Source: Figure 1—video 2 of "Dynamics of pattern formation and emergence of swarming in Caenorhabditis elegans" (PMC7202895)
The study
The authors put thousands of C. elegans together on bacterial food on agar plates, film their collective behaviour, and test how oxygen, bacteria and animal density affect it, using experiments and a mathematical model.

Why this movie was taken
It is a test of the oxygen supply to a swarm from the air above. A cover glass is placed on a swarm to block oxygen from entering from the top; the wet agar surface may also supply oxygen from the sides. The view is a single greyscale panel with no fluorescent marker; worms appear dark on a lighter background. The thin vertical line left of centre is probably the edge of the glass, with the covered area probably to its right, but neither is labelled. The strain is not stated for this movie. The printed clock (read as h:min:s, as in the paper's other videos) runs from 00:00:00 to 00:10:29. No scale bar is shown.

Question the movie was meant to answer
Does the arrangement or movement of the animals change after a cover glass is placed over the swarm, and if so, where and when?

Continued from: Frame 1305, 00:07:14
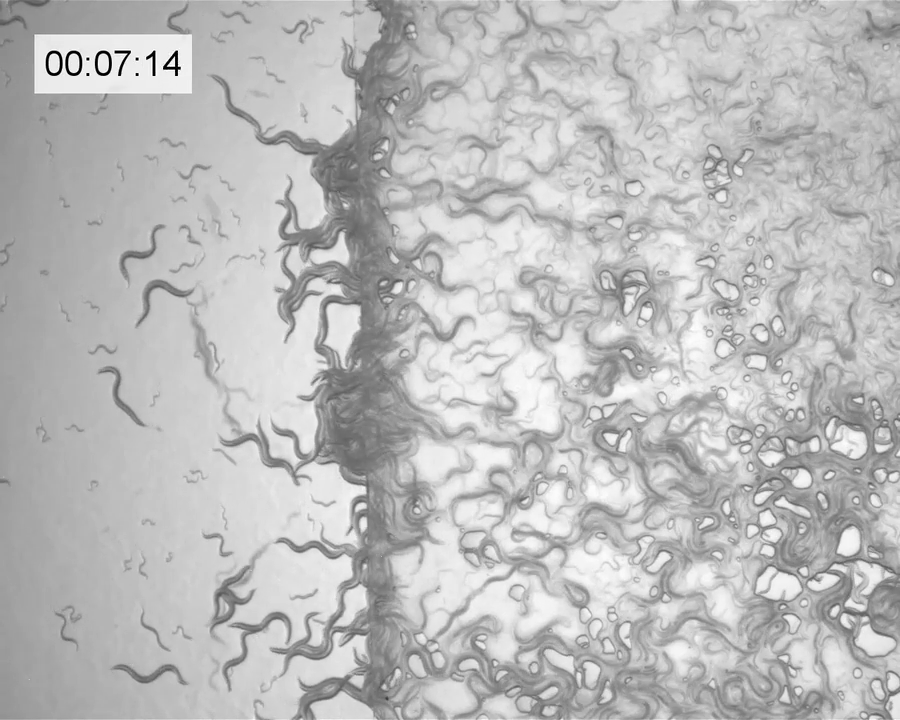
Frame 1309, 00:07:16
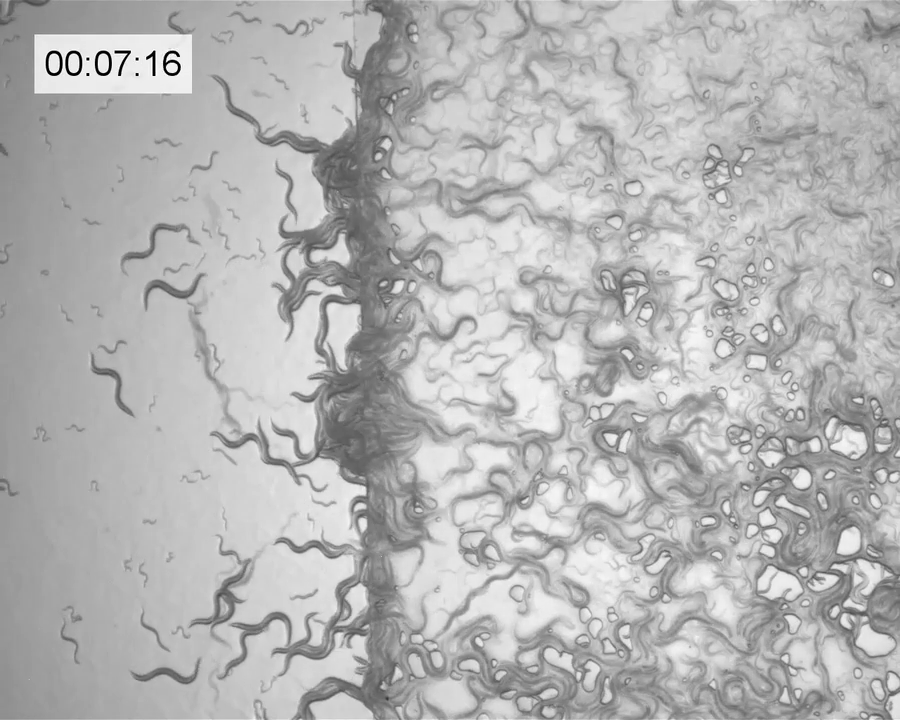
The swarm keeps its layout over these two seconds, while its free adults keep crawling outside the glass. The adult near the lower margin continues toward the rim, covering roughly a quarter of a body length, and two farther up also shift rimward; a fourth moves the other way. This slightly strengthens the case for attraction to the group or avoidance of 21% oxygen, but four short paths cannot exclude chance.

A smaller worm on open agar reaches the tip of a lower strand and touches it, showing that strands can gain animals from outside as well as from the rim. Probably contact or the shared water film then holds it. Within that strand another adult extends outward, so tethered animals remain active.

In the middle dome, bodies rearrange and the upper flank loosens slightly while the lower part stays dense; its base still trails inward. Deeper gaps barely move, and the coil near the rim persists, which over so short an interval says nothing about arrest.

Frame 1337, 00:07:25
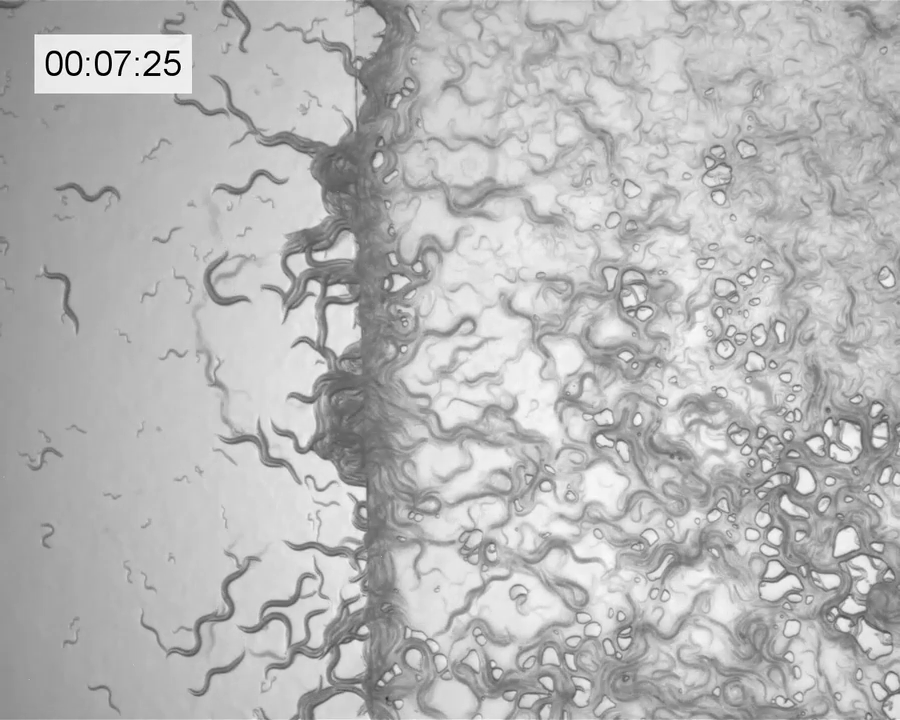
The swarm still exchanges animals with the open agar, and arrivals are now clear: an adult enters from open agar at about 7:20 and advances roughly a body length toward the rim by 7:25. Another free adult travels rimward and toward the upper margin, while one near the middle curls into a hook just short of the outer tufts. One crawls the other way, so the bias toward the group is suggestive, not uniform. The adult I was following near the lower margin reaches the strands by about 7:18 to 7:20, where I lose it among them. Aversion to 21% oxygen, food or contact could each explain such returns.

Lower strands splay outward and one near the upper clump gains a fork, so tethered adults keep probing. Under the glass, the dense base below the dome thins and its brush opens, perhaps as the queue clears. Small sharp gaps behind the rim stay fixed, with adults wrapped around them, consistent with trapped air. Deeper worms still change posture: no arrest.

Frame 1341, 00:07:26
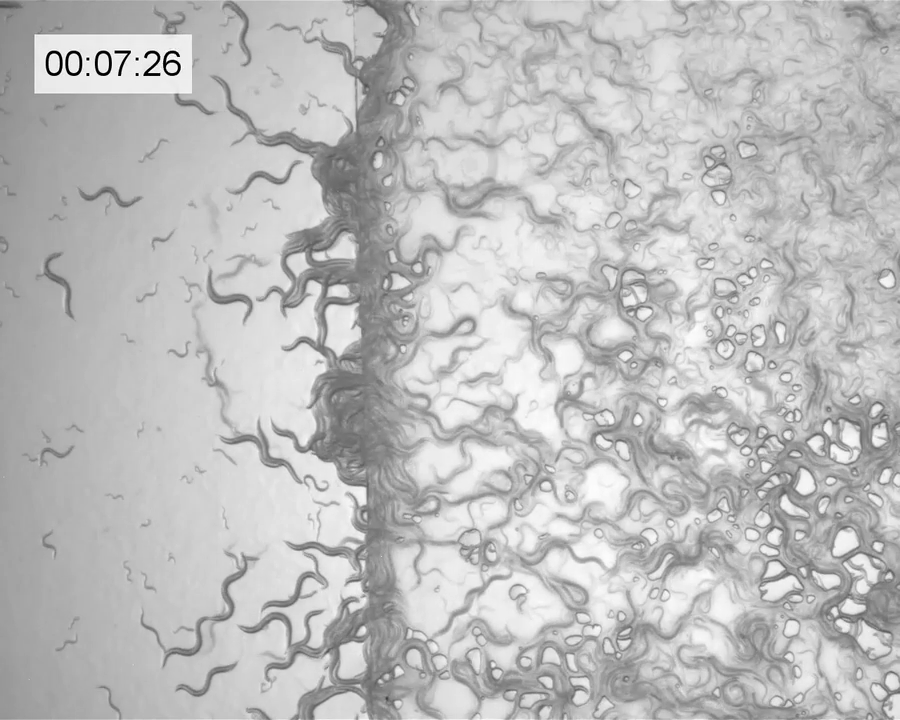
Over about a second the swarm keeps its layout, while adults on open agar crawl briskly and steer separately. The farther of two adults crawling toward the upper clump covers roughly a third of a body length; the nearer covers less. Such progress needs well-coordinated waves of body-wall muscle contraction. In other work some strains move fast at 21% oxygen, but the strain here is unknown.

The hooked adult unwinds by sliding along its own curve, its leading end now bending toward the lower margin, so the hook was a turn in progress. The outermost adult moves toward the upper margin as its front bends rimward. Near the lower margin, another moves slightly outward, so the rimward bias is still not uniform.

At the middle dome, one projecting adult folds back against the clump, while a tethered adult in the tufts above stretches slightly outward: contact holds the groups without stopping their members. Under the glass there is little change, uninformative about oxygen over so short a time.

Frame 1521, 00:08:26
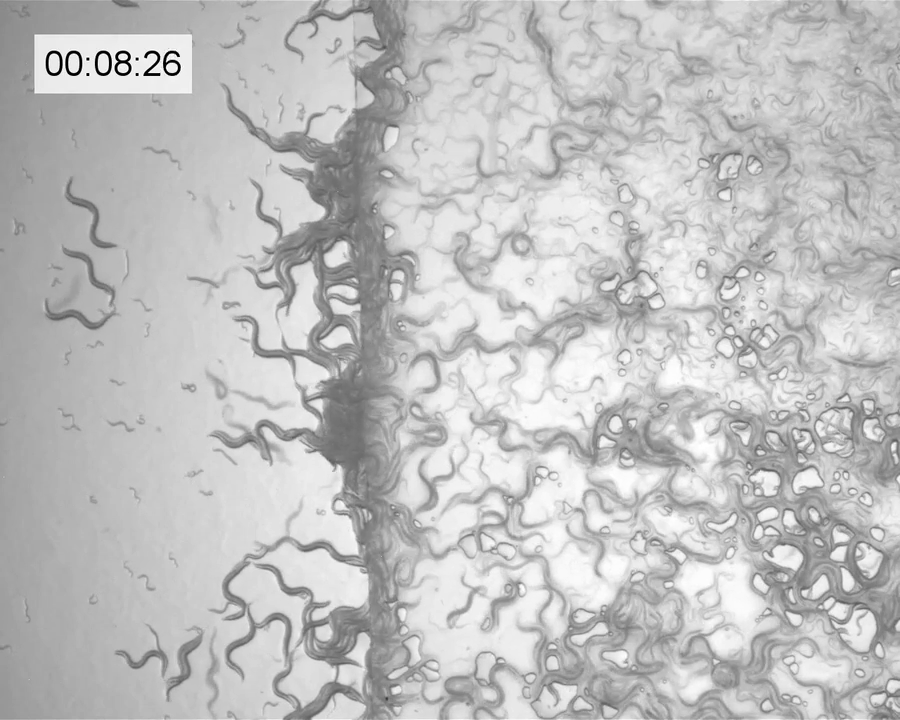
The swarm is sending fewer animals to its middle edge, and the structures they fed are shrinking. The brush of adults queued behind the middle dome breaks into separate worms by about 7:57 and is mostly gone by 8:26, while the dome contracts into a smaller, denser knot. This supports the idea that supply from under the glass maintained it, though some members may have moved into neighbouring strands. Between the dome and upper clump, tethered adults join into looped arches, probably held by contact and the water film.

Near the lower margin, the covered mat pulls away from the rim, leaving a clearing deeper inside. Adults wrapped around one gap cluster there mostly leave by 8:16 to 8:26, yet the gaps remain sharply outlined, which strengthens the case for trapped air and shows that it does not hold worms permanently.

Outside, new adults arrive and roam well away from the group, so attraction to it is not universal. Covered worms behind the rim still bend but relocate slowly, about a third as far in 4 s as rim animals. That contrast, within a body length or two of the edge, fits oxygen entering from the side, and slower worms would also supply the edge more slowly.

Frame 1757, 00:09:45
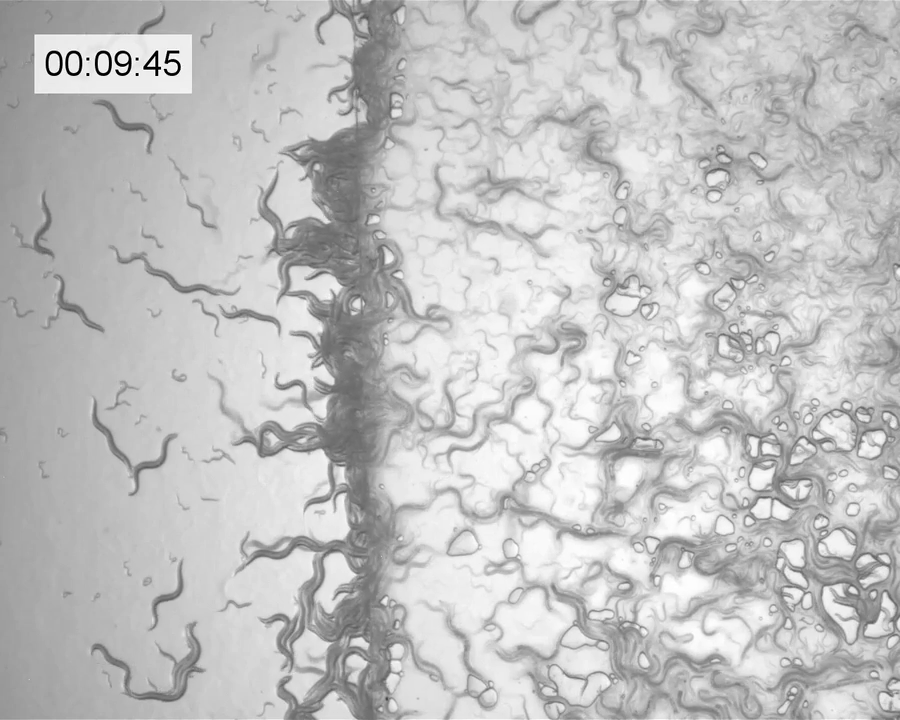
The swarm pulls its outer clumps together while more adults roam free. The open arches between the upper clump and the middle dome fill from about 9:06, and by 9:45 a nearly continuous, tufted band joins them. Arriving animals and folding tethered ones probably both contribute, held by contact, water film or shared low oxygen. Behind the dome, covered adults form a brush again by about 9:18, so supply from under the glass continues in pulses.

Near the lower margin, the long looped strand breaks up by about 8:53, leaving a hooked adult free. Free adults roughly double by 9:45, probably through detachments as well as arrivals, and some touch in pairs, so aversion to open air is not absolute.

In the clearing, a row of small gaps fuses into an elongated one by 9:18, then rounds into a compact shape by 9:32, as trapped air bubbles would under surface tension. Deeper, adults wrap around a pale patch, then loosen by 9:45. Covered worms remain sluggish although neighbours have become sparse, so crowding is not what holds them back; rim animals now move somewhat less too, but still about twice as far in 4 s as those behind them.

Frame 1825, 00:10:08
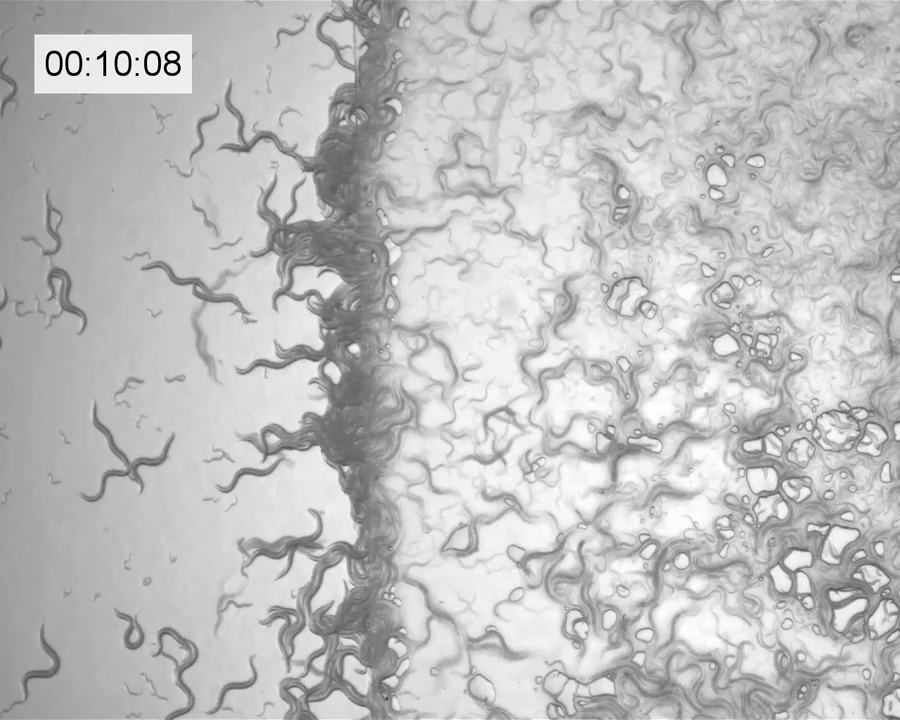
The swarm's outer groups keep exchanging members with the free adults rather than simply growing. Several roaming adults meet near the upper clump and by 10:08 form a loose chain connected to it, while the clump itself loses much of its tuft. Farther out, one adult stays almost in place while others leave and make contact again. Near the lower margin, a chain of touching adults separates by 9:49, so such contacts are often brief. Mutual attraction, chance encounters and wet-film adhesion could each produce this.

Under the glass, adults keep collecting behind the middle dome in a broad, curved brush, so outward supply continues. A cord across the lower clearing breaks up from about 9:57. Nearby, an adult presses around and deforms the compact gap, which stays nearly fixed; a trapped bubble should yield this way, and its surface tension may hold the worm. Covered animals still bend after ten minutes, but now move only about a third as far in 4 s as at the start. Any oxygen depletion has therefore probably slowed as well as redistributed them, without stopping them.

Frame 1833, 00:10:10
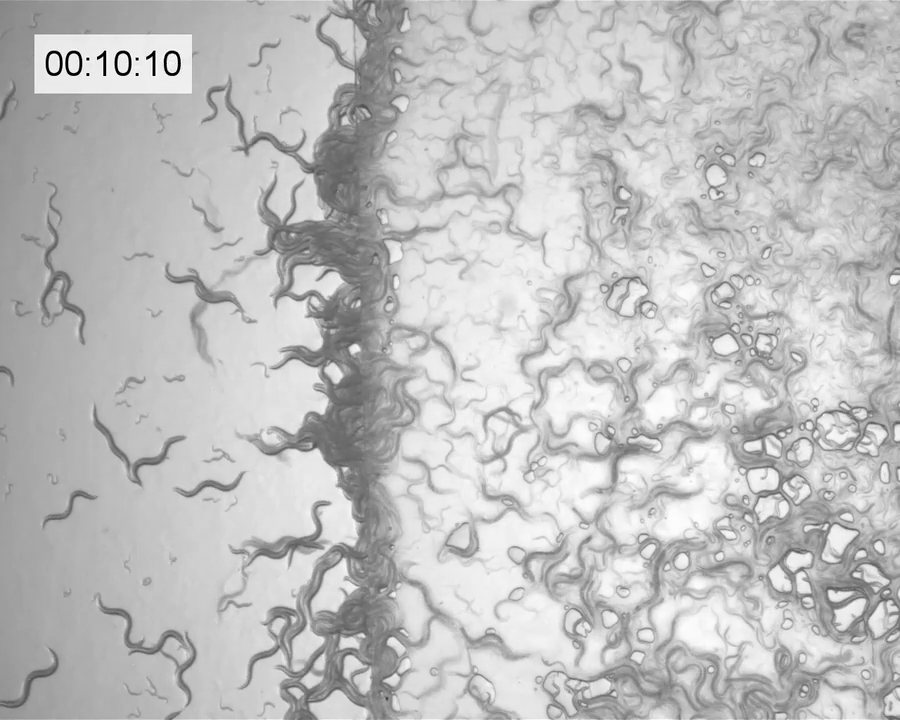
The swarm's groups outside the glass trade members within two seconds, showing how fast contacts form and break. In a three-adult contact far from the rim, one adult crawls off outward while the other two stay touching. Another adult leaves the area beside the middle dome and moves outward by roughly half a body length.

Other adults join: one reaches the tip of the upper chain, two farther out make contact, and near the lower margin a free adult meets a strand. Nearby, a tightly looped adult unwinds until its front reaches a neighbour. Such quick detachment means that wet-film adhesion, if present, is weak enough for body-wall muscle to overcome. Whether worms seek contact or merely bump into each other remains open.

Tethered animals also reverse their probing: one between the dome and upper clump draws back toward the rim, perhaps avoiding open air. Covered worms shift only slightly and trapped gaps hold, which says little about oxygen over so short a time.

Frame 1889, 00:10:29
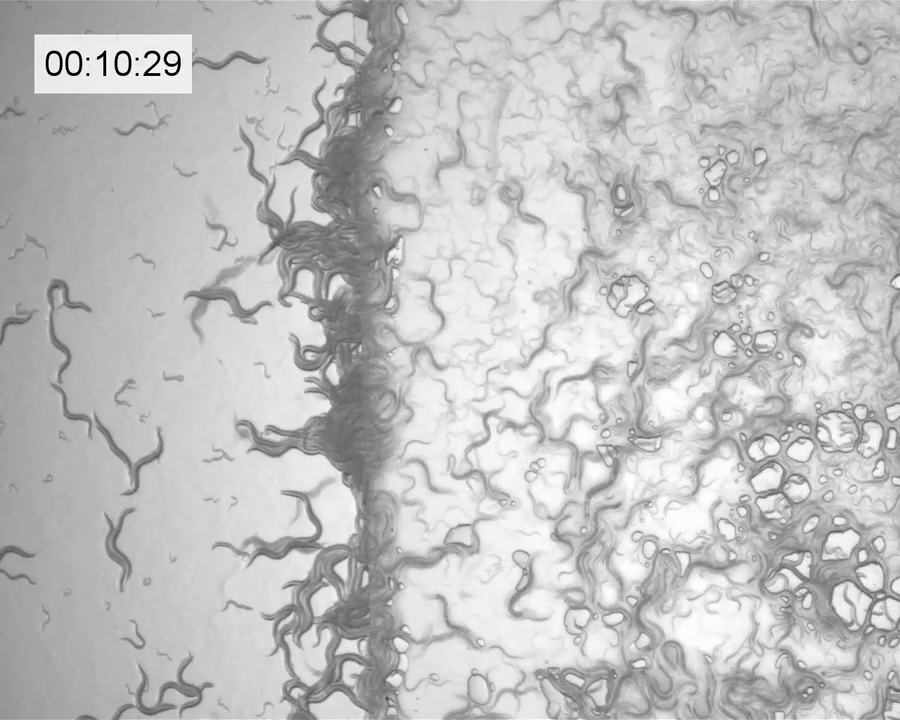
The swarm ends the movie still redistributing under the glass and still active, though slowly. In the lower clearing, the adult wrapped around the compact gap uncoils by about 10:17; adult bodies then stay stretched between the gap's base and the rim, and the gap keeps a flat side. A neighbouring gap keeps an adult at its edge from about 10:20 while the surrounding mat draws away. Trapped air therefore seems to hold worms for tens of seconds, through surface tension, oxygen or both. Deeper adults align into a cord by 10:29 as the lower clearing opens further.

Outside, the upper chain breaks up while tethered adults splay from that clump again. Farther out, roaming adults join nearly end to end by 10:29; mutual attraction, chance contact or water film could link them.

Over ten minutes, the covered animals massed at the probable glass edge within the first minutes, thinned behind it, and slowed to roughly a third of their early displacement, while animals at the edge slowed far less. That pattern fits side-supplied oxygen and aerotaxis, but without oxygen measurements or an uncovered baseline, it cannot prove the cause.

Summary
A *C. elegans* swarm is a crowd of respiring animals that both deplete and sense oxygen. In other work, worms flee about 1% oxygen, and *npr-1* mutants strongly avoid 21% while the laboratory strain N2 responds weakly to it (PMC9249223). At 0:00 the swarm is a continuous mat with a ragged margin set back from the probable glass edge. Bundles reach the edge by about 0:30 to 0:37, and the margin then packs into a nearly continuous rim by 2:12 and a wall by 3:36. Behind it the mat thins, from pale patches at 1:32 to a broad clearing by 4:20 that deepens through 10:29. From about 2:25 adults gather outside the edge, first as probing fans, then as clumps that exchange members with the rim and with roaming adults. By 10:29 these form a tufted band along much of the edge. Covered worms keep bending throughout but slow about threefold, while rim animals slow far less. The likely process is outward migration toward side-supplied oxygen, with adults retained at the edge by oxygen preference, contact or the water film, and those left inside slowing as oxygen falls.

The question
Largely answered for what changes, not for why. Animals mass at the probable glass edge within two to three minutes, and the covered mat progressively empties (compare 0:00, 3:36, 7:09 and 10:29). Thinning is strongest just behind the rim but also affects the deep mat from the first minutes; a gap-rich network toward the lower margin stays densest, with a boundary that holds its place from about 5:23 to at least 9:45. Movement changes too: behind the rim, the distance bodies shift in 4 s falls from about 0.09 adult length in the first 45 s to about 0.03 from 6:40 on, most clearly between 3:36 and 6:40. It falls as the mat becomes less crowded, so crowding does not explain it. Net outward drift inside is small beside this back-and-forth motion. In another movie of this study, isolated *npr-1* animals slow about threefold as oxygen falls from 21% to roughly 10 to 3%, then speed up near 1%; slowing here therefore fits intermediate oxygen better than about 1%, though the strain is unknown. Continued movement does not exclude low oxygen, since arrest took hours in anaerobic conditions (PMC5951539). Without an uncovered baseline, a control swarm or oxygen readings, compression, a liquid film, lost food, early departure of fast animals or ordinary swarm advance remain possible contributors.

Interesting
1. Covered worms slow while animals at the edge, about a body length away, stay much more active (6:40 to 10:29). Confidence: high for the slowing, low to moderate for oxygen as the cause. Test: lift the glass, or cover with a gas-permeable sheet, and see whether speed recovers; compare oxygen-sensing mutants.

2. Adults crossing the edge often stay in tethered clumps (5:08 to 10:29). They may share lowered oxygen or be held by capillarity; contacts break within seconds (10:10), so any adhesion is escapable. Confidence: high for the clumping, low for the cause. Test: vary oxygen and surface wetness outside the glass.

3. Sharp-edged gaps persist, fuse and change shape (9:18 to 10:29), with adults wrapping around them for tens of seconds. They are probably trapped air, which might be local oxygen refuges. Confidence: moderate for air, low for refuge. Test: image oxygen with a sensing film and compare air with nitrogen bubbles.

4. Many worms left in the clearing at 10:29 look thin and small, whereas the rim is rich in adults. Larvae may migrate less, tolerate low oxygen better, or be left behind. Confidence: low, since focus and overlap affect apparent size. Test: cover age-synchronised and mixed swarms, and track animals by stage.

